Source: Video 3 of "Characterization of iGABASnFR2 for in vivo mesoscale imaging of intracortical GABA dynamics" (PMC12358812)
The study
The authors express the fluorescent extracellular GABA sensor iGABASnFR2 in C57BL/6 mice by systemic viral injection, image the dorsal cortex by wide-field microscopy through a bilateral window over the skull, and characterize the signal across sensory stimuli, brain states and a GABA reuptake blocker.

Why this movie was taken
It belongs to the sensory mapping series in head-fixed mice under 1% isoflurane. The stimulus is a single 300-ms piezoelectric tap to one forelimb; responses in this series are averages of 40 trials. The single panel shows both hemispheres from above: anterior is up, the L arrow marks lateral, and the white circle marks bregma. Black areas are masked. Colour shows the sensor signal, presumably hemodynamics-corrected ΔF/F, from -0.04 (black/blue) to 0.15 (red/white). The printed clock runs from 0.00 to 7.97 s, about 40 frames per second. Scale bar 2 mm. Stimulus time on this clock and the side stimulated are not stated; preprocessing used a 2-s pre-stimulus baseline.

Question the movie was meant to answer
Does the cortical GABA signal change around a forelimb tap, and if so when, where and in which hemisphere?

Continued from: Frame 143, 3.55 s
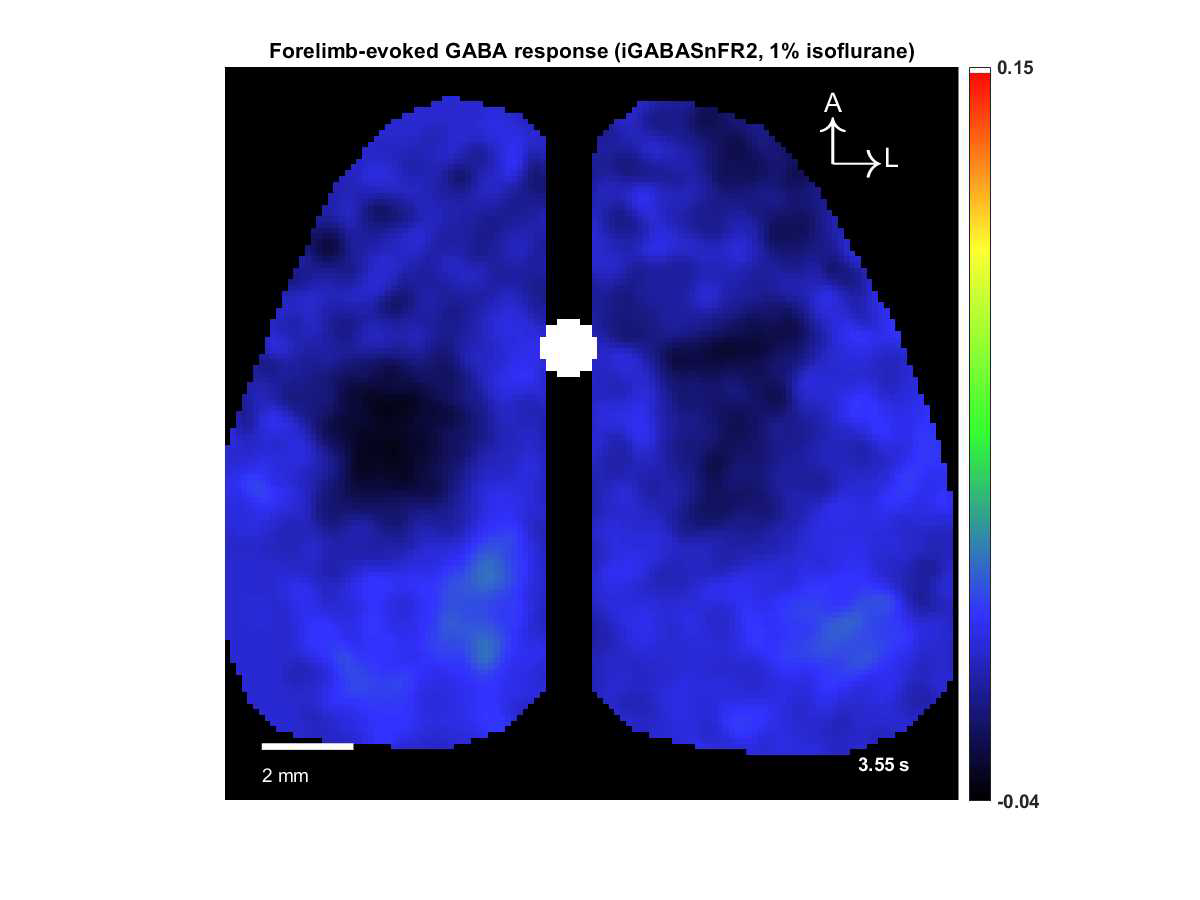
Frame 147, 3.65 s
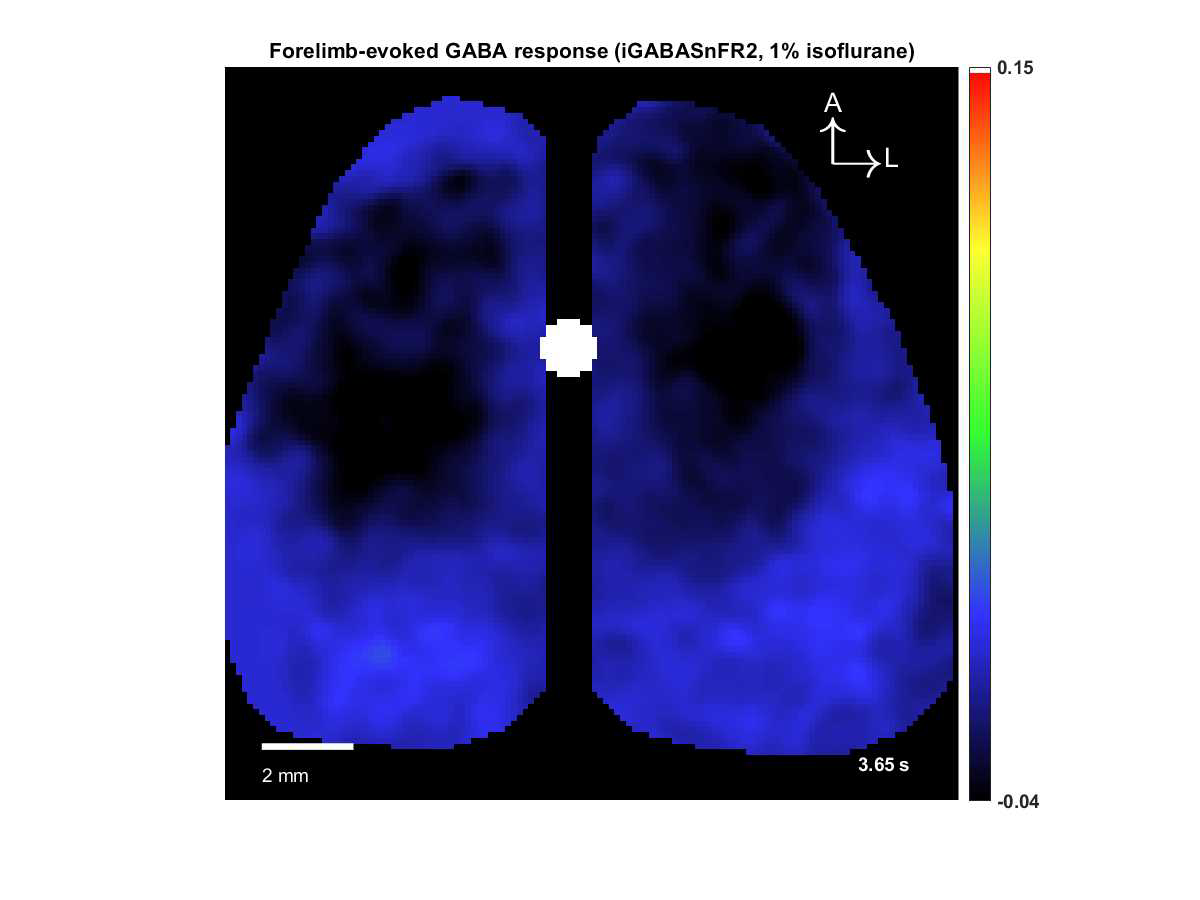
The sensor signal keeps sinking where the tap had raised GABA, probably because interneurons fall quiet after the evoked burst while uptake continues. The right trough grows from a narrow band at bregma level into a rounded area over probable forelimb cortex by 3.63 s, and the left one widens laterally and forward. Both reach the scale floor of -0.04, so their true depth is hidden. Frontal motor areas on both sides follow to about -0.02 to -0.04, whereas posterior cortex stays near zero as its small patches fade to about 0.01.

A spreading down-state under isoflurane would fit. Yet the fall comes about 0.6 s after the label, when evoked blood flow typically rises in mouse cortex, so undercorrected haemoglobin absorption remains a serious alternative. The left trough is at least as broad as the right despite its weaker response, so undershoot does not simply scale with release. The right band's rounding makes a single vessel less likely than I suggested, but not blood in the tissue.

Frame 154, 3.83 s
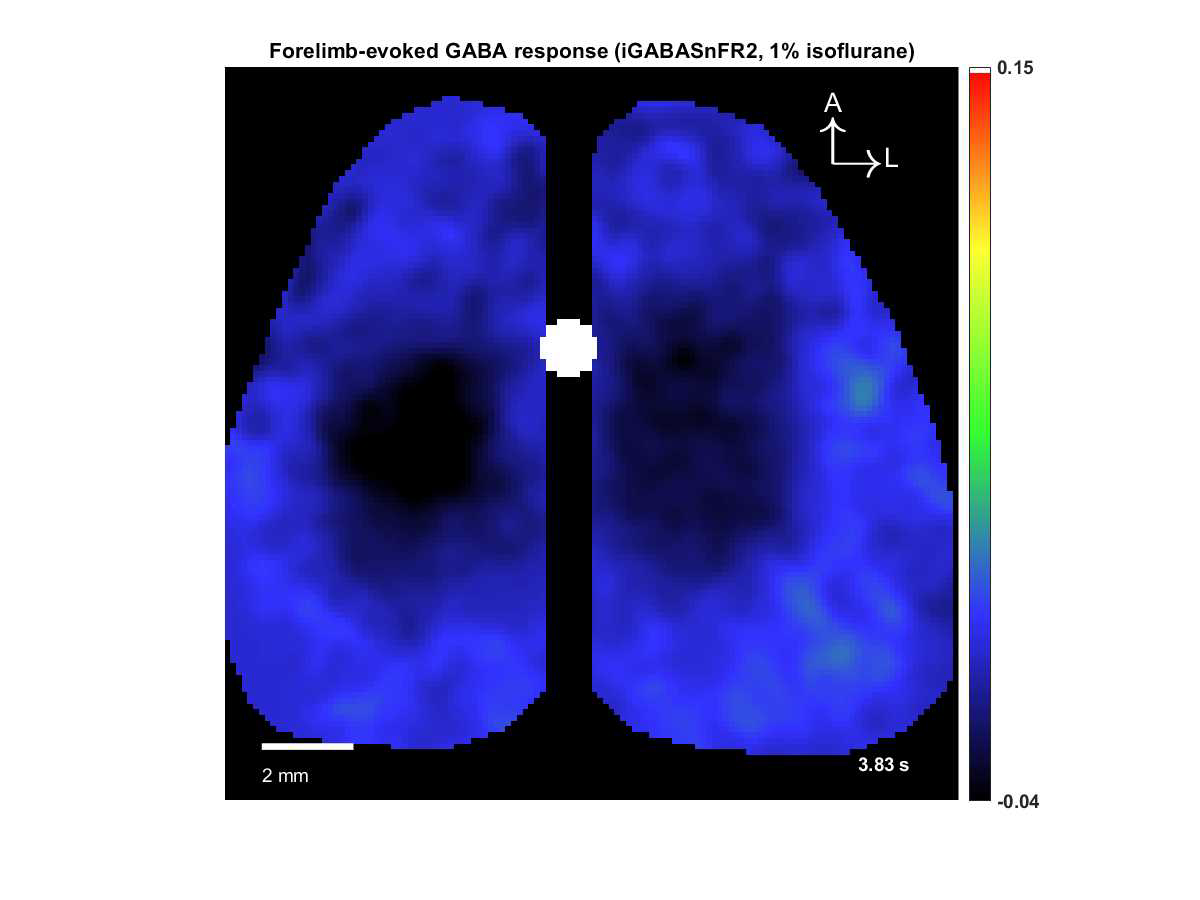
Interneurons are probably resuming GABA release around the edges of the post-tap trough, first in frontal and lateral cortex. The trough is at its most extensive near 3.73-3.75 s, after the right side has spread from probable forelimb cortex toward the midline and posteriorly. The right trough then lifts off the scale floor to roughly -0.02 to -0.03 by 3.83 s. Frontal cortex returns toward zero on both sides together, mainly between 3.75 and 3.83 s. The left trough withdraws from lateral cortex into a compact core behind bregma level, still at the floor.

This refilling within about 0.1 s weakens the haemoglobin explanation for the frontal and right-sided dip, because evoked blood volume should reverse more slowly. A staggered exit from a down-state fits better, though blood absorption could still contribute, especially to the persistent left core.

Right lateral patches, in probable barrel or secondary somatosensory and posterolateral cortex, reach about 0.02-0.03. That is no larger than the pre-tap fluctuations, so they need not be a second evoked response.

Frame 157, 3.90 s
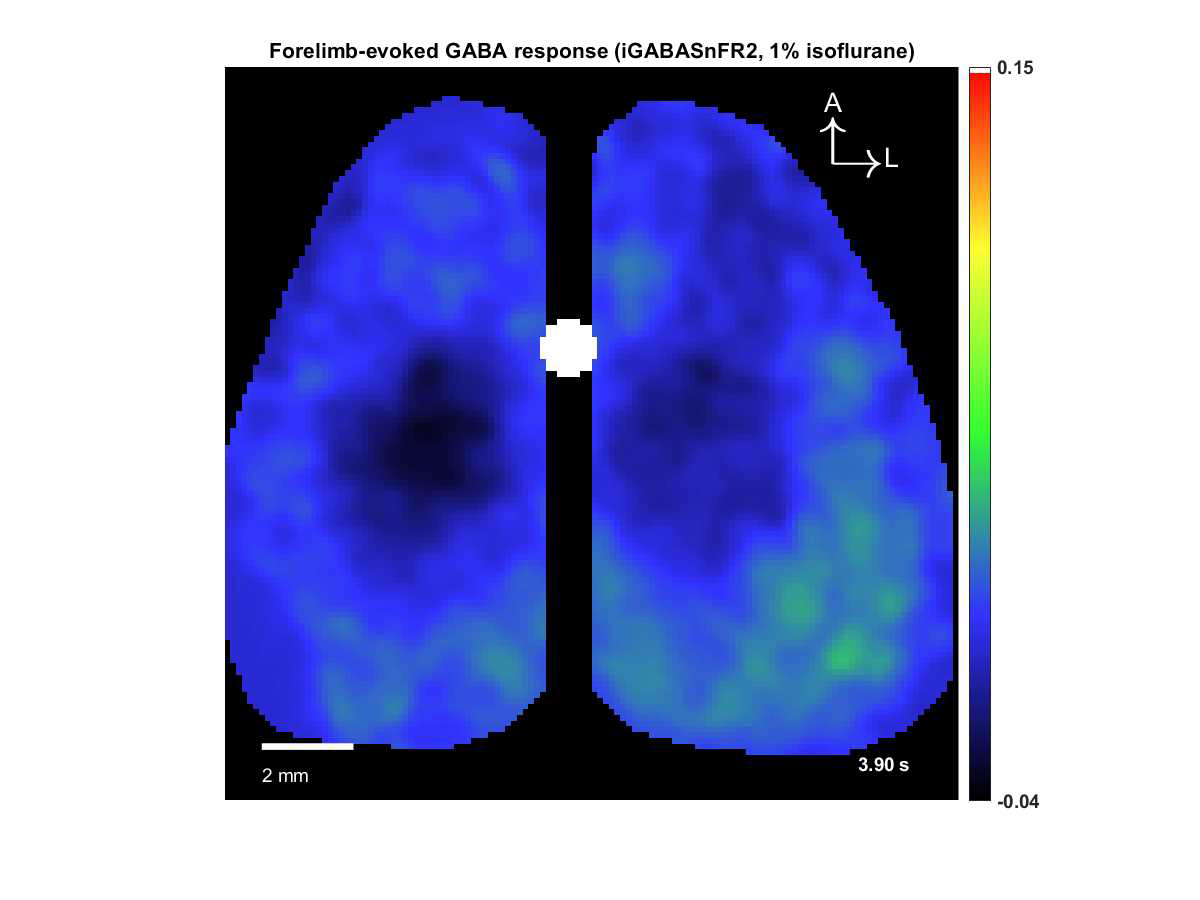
Interneurons across posterior cortex are probably releasing GABA in a second, broad wave that surrounds the post-tap troughs without filling them. Most of the rise comes between 3.80 and 3.90 s. Right posterolateral cortex, probably lateral visual, auditory or association areas, leads and reaches about 0.04 by 3.90 s. Right medial posterior cortex, in probable visual and retrosplenial areas, climbs to about 0.02-0.03, with a left counterpart of similar peak but smaller extent. A patch near the midline just ahead of bregma on the right, in probable motor cortex, also rises.

Peaking outside forelimb cortex about 0.9 s after the label, and weaker than the pre-tap rise at 1.00 s, this looks more like an isoflurane up-state than direct thalamic drive, though a delayed tap-triggered rebound remains possible.

The troughs lift too, to about -0.01 to -0.02 on the right and -0.02 to -0.03 on the left, yet stay well below their surroundings. A broad GABA rise could therefore be riding on slower blood absorption.

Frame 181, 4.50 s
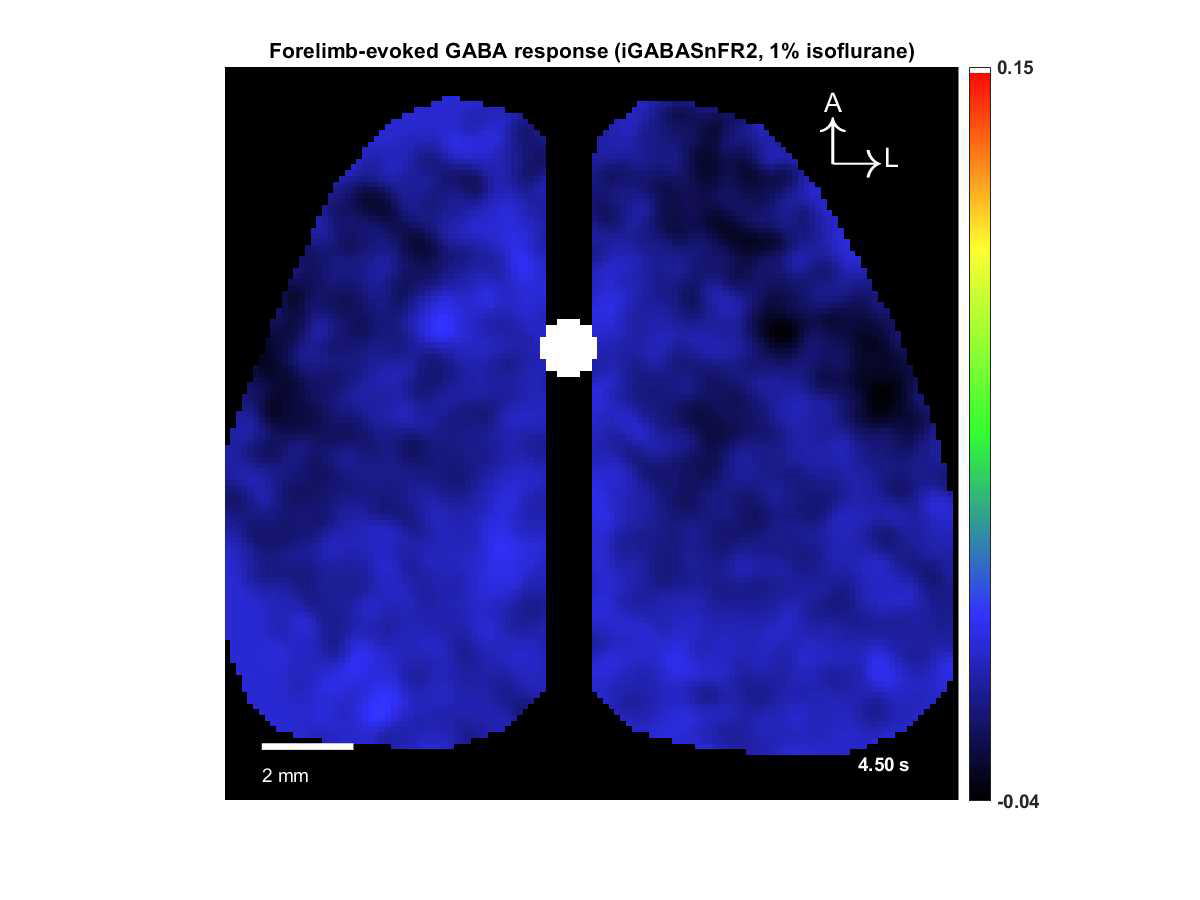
Extracellular GABA settles back into weak, uneven fluctuation as the broad posterior wave ends, probably because interneurons there stop releasing together and uptake catches up. Medial posterior cortex and the left counterpart lose the wave by 4.00 s, whereas right posterolateral cortex weakens to about 0.02, brightens slightly again at 4.15 s and fades through 4.30 s.

The post-tap troughs lose their outlines by 4.10-4.20 s, and both genuinely recover. After sagging again at 4.00-4.05 s, much of cortex rises together and brings each former trough to about zero by 4.15 s, slightly positive on the right. Recovery about 1.2 s after the label is rather early for evoked blood volume, but does not exclude a partial haemoglobin contribution. Weak paired dips beside the midline behind bregma return at 4.30 s, then lessen.

Small frontal rises, to about 0.02 on the left at 4.30-4.40 s, give way to a bilateral fall by 4.50 s, deepest in frontolateral cortex. This fast fall, sparing midline and posterior cortex, resembles the pre-tap trough at 2.10 s, so it is probably another isoflurane down-state rather than a continuing tap response.

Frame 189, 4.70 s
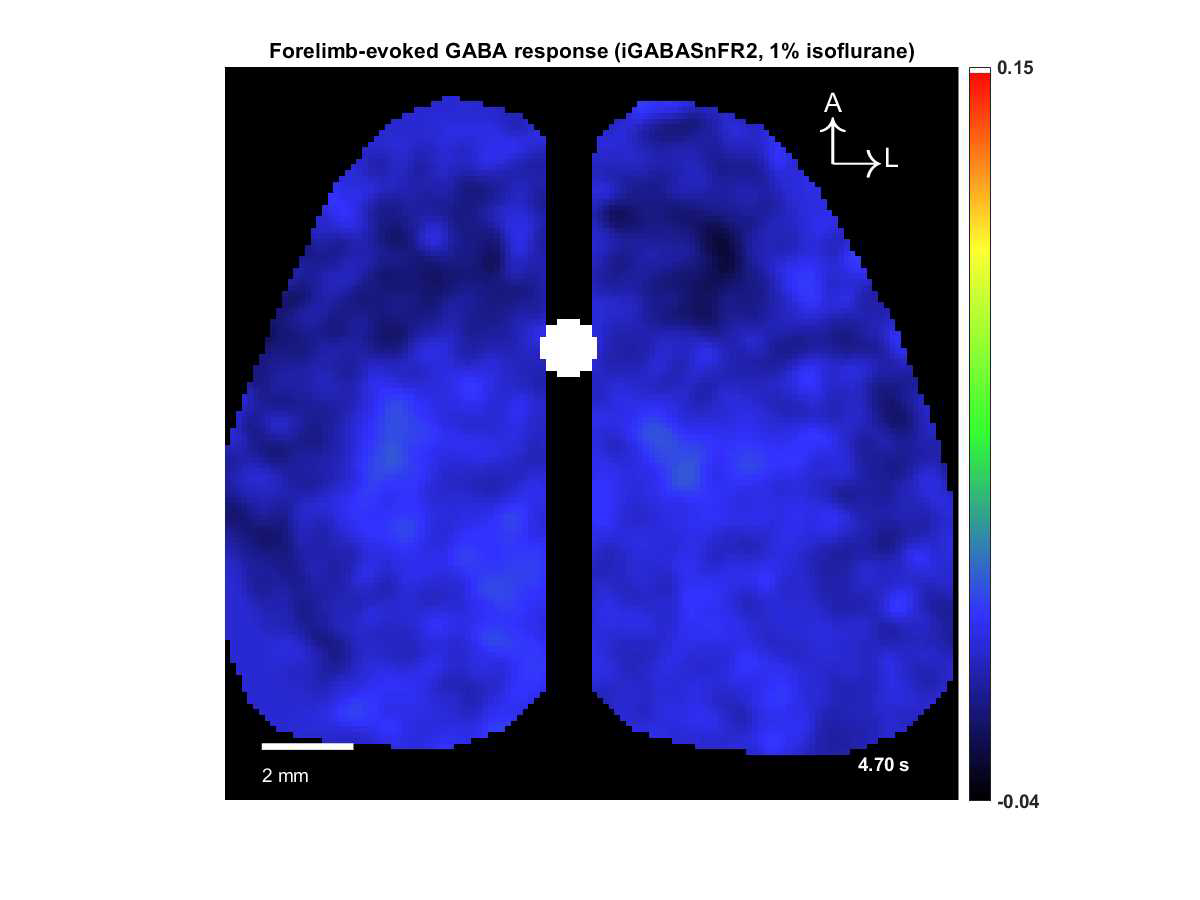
Interneurons in parietal cortex of both hemispheres are probably releasing GABA again as their local networks leave the down-state, while motor networks lag. The low state first becomes more diffuse: by 4.58-4.60 s the right frontolateral focus at bregma level has softened, but right frontal, central and parietal cortex is dim too. Recovery is then fast, mainly between 4.63 and 4.70 s. Patches behind bregma reach about 0.02, the right one more medial than the left, in probable medial parietal or trunk/hindlimb cortex and more lateral parietal or barrel cortex respectively.

Frontal cortex, probably motor, stays near -0.01 to -0.02 on both sides, and is lowest, close to -0.03, in a right frontolateral spot.

About 1.7 s after the label, this weak, bilateral rise resembles the pre-tap fluctuations more than renewed forelimb drive. Its positive signal near the earlier troughs also leaves little room for strong lingering blood absorption there.

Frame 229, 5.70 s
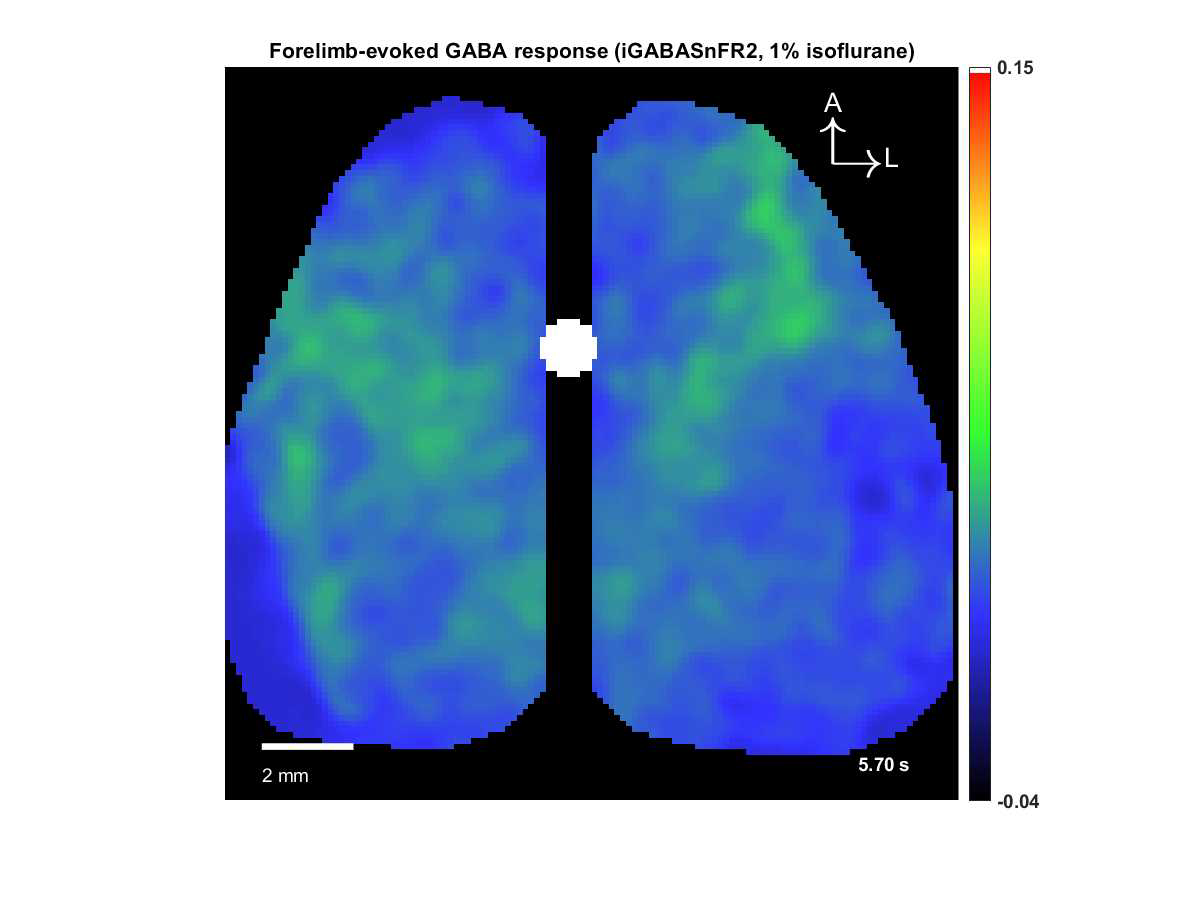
Interneurons in paired parietal territories release GABA in repeated episodes, then much of both hemispheres joins in, probably as up-states recruit wider networks. The patches behind bregma strengthen to about 0.03 by 4.80 s together with posteromedial cortex, which then fades. By 5.03 s they condense into foci over probable hindlimb/trunk somatosensory and adjoining parietal cortex, the left near 0.04-0.05. Dominance then shifts right, reaching about 0.05 at 5.38 s, before both sides ebb by 5.53 s. These matched foci suggest callosal or shared thalamic coordination.

By 5.70 s, GABA reaches roughly 0.02-0.04 across much of the cortex, strongest in left central and right frontolateral areas, while posterolateral edges stay low. This spread in under 0.2 s is faster than expected for blood volume, though a sharp left lateral border leaves a correction residual possible.

In this parietal territory the signal stays above anything seen before the tap for most of 5.0-5.8 s. Whisker and hindlimb recordings of the same series also show a broad bilateral rise at about 5-6 s. A delayed, stimulus-triggered rebound is therefore likelier than purely spontaneous activity, while its bilateral spread and 2-2.7 s lag rule against direct forelimb drive. A slow residual of the evoked blood response, repeated across stimuli, is the main alternative.

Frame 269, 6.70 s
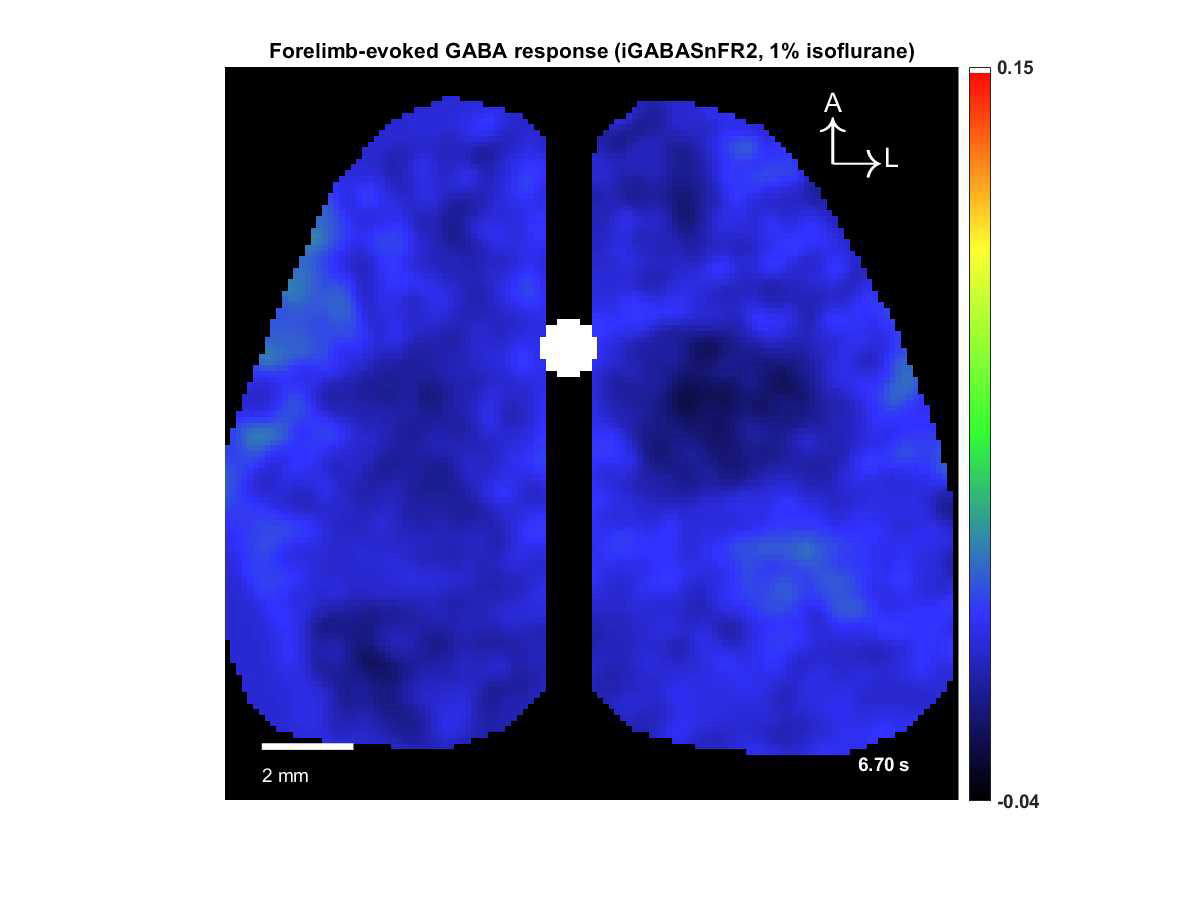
Interneurons over much of both hemispheres probably stop releasing GABA together as the up-state ends, then restart, with right central cortex rejoining least. The broad rise fades by 5.88 s, lingering in posteromedial and frontal areas, and by 6.03 s both sides are low, with lateral troughs behind bregma, deeper on the right. A second bilateral rise follows: frontal, probably motor, cortex reaches about 0.03-0.04 at 6.20 s, more strongly on the left, and by 6.28 s posterior and most central cortex has joined at about 0.02, leaving only a right centrolateral patch near zero. It ebbs by 6.40 s.

By 6.53-6.60 s a deep trough, near -0.04, covers right probable forelimb somatosensory and adjoining motor cortex, with a weaker left counterpart. It shrinks to about -0.03 behind bregma by 6.70 s, while right parietal and left lateral edge patches reach only about 0.02.

This dip, about 3.5 s after the label, follows a broad up-state rather than a focal burst. Its rapid deepening suggests a down-state, but right centrolateral cortex staying below its surroundings since 6.03 s could also include slower blood absorption following the up-state.

